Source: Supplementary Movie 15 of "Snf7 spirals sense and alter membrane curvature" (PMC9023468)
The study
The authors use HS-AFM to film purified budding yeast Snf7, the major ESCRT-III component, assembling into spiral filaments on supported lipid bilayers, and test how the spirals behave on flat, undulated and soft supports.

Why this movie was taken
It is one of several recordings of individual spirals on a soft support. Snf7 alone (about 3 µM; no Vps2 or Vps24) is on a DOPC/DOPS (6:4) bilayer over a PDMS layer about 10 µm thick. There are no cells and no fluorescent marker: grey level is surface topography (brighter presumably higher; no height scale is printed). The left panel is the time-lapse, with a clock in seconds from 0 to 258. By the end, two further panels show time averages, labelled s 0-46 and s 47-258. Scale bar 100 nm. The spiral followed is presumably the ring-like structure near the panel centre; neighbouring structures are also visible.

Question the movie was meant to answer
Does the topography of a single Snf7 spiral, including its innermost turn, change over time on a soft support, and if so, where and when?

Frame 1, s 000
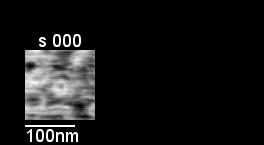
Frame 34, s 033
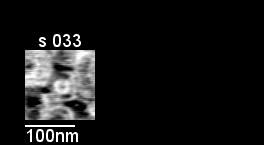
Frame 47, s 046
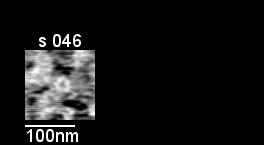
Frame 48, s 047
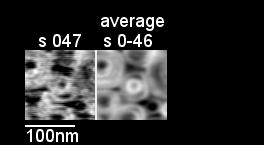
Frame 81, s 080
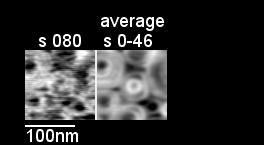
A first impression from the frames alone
One-way, local reversal of the inner turn from raised ring to pit within one to two scans. Seen: the inner turn stands above its outer arc and the neighbours through the 46 s scan. From 47-48 s the centre is a pit inside a low rim, and no clear later scan shows the raised ring again. The two averages confirm this, and the outer turn keeps its footprint of about 50 nm. Neighbouring holes do not deepen in the second average, so a global contrast change is a poor explanation. Inference: an overbent turn on a soft support has two out-of-plane shapes and snaps between them. Loss of inner filament or a tip push could give the same picture. Snf7 is alone here, so no partner ESCRT protein is needed.

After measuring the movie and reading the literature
Spiral's inner ring drops, already reported
The innermost ring of one Snf7 protein spiral on a soft support drops from a raised ring to a hole within about one to two scans, an event the source paper already describes, plots and labels as buckling, although this movie alone cannot exclude loss of that ring.

The cause is not tested here: no force trace or raw height is available, and the one rigid-support movie failed as a control because its spirals grow and drift.

Snf7 forms flat spirals on membranes, and the question is whether the tightest turn can leave the plane when the support is soft. In Movie 15, one spiral, it clearly changes state once. For 47 scans the inner ring is the brightest part of the spiral; from s 47-48 its centre is a hole. Core and ring fall from 176 to 73 and from 204 to 125 grey, and a step of up to two frames fits better than ramps of five seconds or more. The change is local (-1.67 SD against at most -1.03 elsewhere) and the field shows no coincident jump. Four of five neighbouring holes become slightly shallower and one darkens at another time. The ring does not return to its raised range in 212 later frames, though the image degrades after about s 241.

An inner-turn drop is seen in 4 of 4 other soft-support movies that the authors chose for it. It reverses in 1 of the 5 (Movie 16, four times). That reversal is the best evidence that filament moves rather than disappears. The pit is the lowest point in Movies 14 and 17, but in Movie 15 it is lower than only 5 of 10 gaps, and in Movie 13 than 1 of 7. In Movie 13 the ring goes without the centre falling, and in Movie 15 the lost grey is only 57% balanced nearby. Filament loss therefore stays open for those two. Narrow holes read too shallow, and the authors' calibrated Fig. 8d does place a pit below its surroundings, so buckling remains the better reading, at about 65%.

None of this is new. The paper labels Movie 15 as this transition, describes it, raises degradation as the rival, answers it with Movie 16 and concludes that Snf7 alone suffices. Fig. 8b-d plots what matches this event near 46 s. Fig. 6e-g and its text also report protruding rings that collapse toward the plane on PDMS, so even the raised starting shape is covered. Figure 7 and Supplementary Fig. 4 add no buckling trace. What remains is caution about two of the spirals, not a new finding.

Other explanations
1) Loss or shift of the inner filament, about 25% for this spiral. For: pit below only 5 of 10 gaps; central grey not conserved; permanent; in Movie 13 the ring goes without the centre dropping and the centre is below 1 of 7 gaps, even after s 90. Against: Movie 16 reverses; Movies 14 and 17 pits are the lowest points; Fig. 8d. Gap width also matters: several deeper gaps in Movie 15 are wider (145-184 px against 44), and a finite tip images narrow holes too shallow (tip effect is established knowledge). 2) Collapse of a protruding ring to the plane, as in Fig. 6e-g, rather than below it, about 8%: fits a raised ring becoming level with gaps; against, Fig. 8d pit below surround. 3) Tip push as trigger: untested, can combine with any of these; no force given in the passages found. 4) Contrast, feedback or drift artefact, under 3%. 5) Slow sinking: 5-20 s ramps fit worse; the sloped Fig. 8c trace is probably smoothing (inference).

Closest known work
PMC9023468 (source, opened) is nearest: same event, movie, kymograph, height trace and interpretation. Nothing is left as a new finding; only caveats are added (step time in the movie against the sloped trace; pit level against gaps). PMC6806514 (opened, passages): simulated flat-to-buckled ESCRT-III filament; needs a tilt, no AFM. PMC4720517 (opened, passages): Snf7 structure and spiral-to-superhelix model; no live transition in the passages read. PMC9612822 (opened, passages): simulation where buckling needs a second filament type, unlike Snf7 alone. PMC4073282 (abstract opening only): conical ESCRT-III spirals. The loaded-spring Cell paper was searched by title and not found.

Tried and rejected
Contrast or feedback change: no coincident jump. Slow sinking: worse fits. Return to the raised state in Movie 15: none in 212 frames for the ring, one core value. My earlier wording that neighbouring holes all become shallower was wrong: 4 of 5 do, 1 darkens. Movie 16 run-length threshold was too loose; window means and histogram were used. Movie 13 ring-minus-gap contrast was uninformative; zone averages were used. Movie 13's best single change point is s 90, not the authors' s 28, because the core measure misses the ring loss. Mica step scan failed as a control. Grey-sum volume test: not conserved, but uncalibrated. Changes after s 241: image too poor.

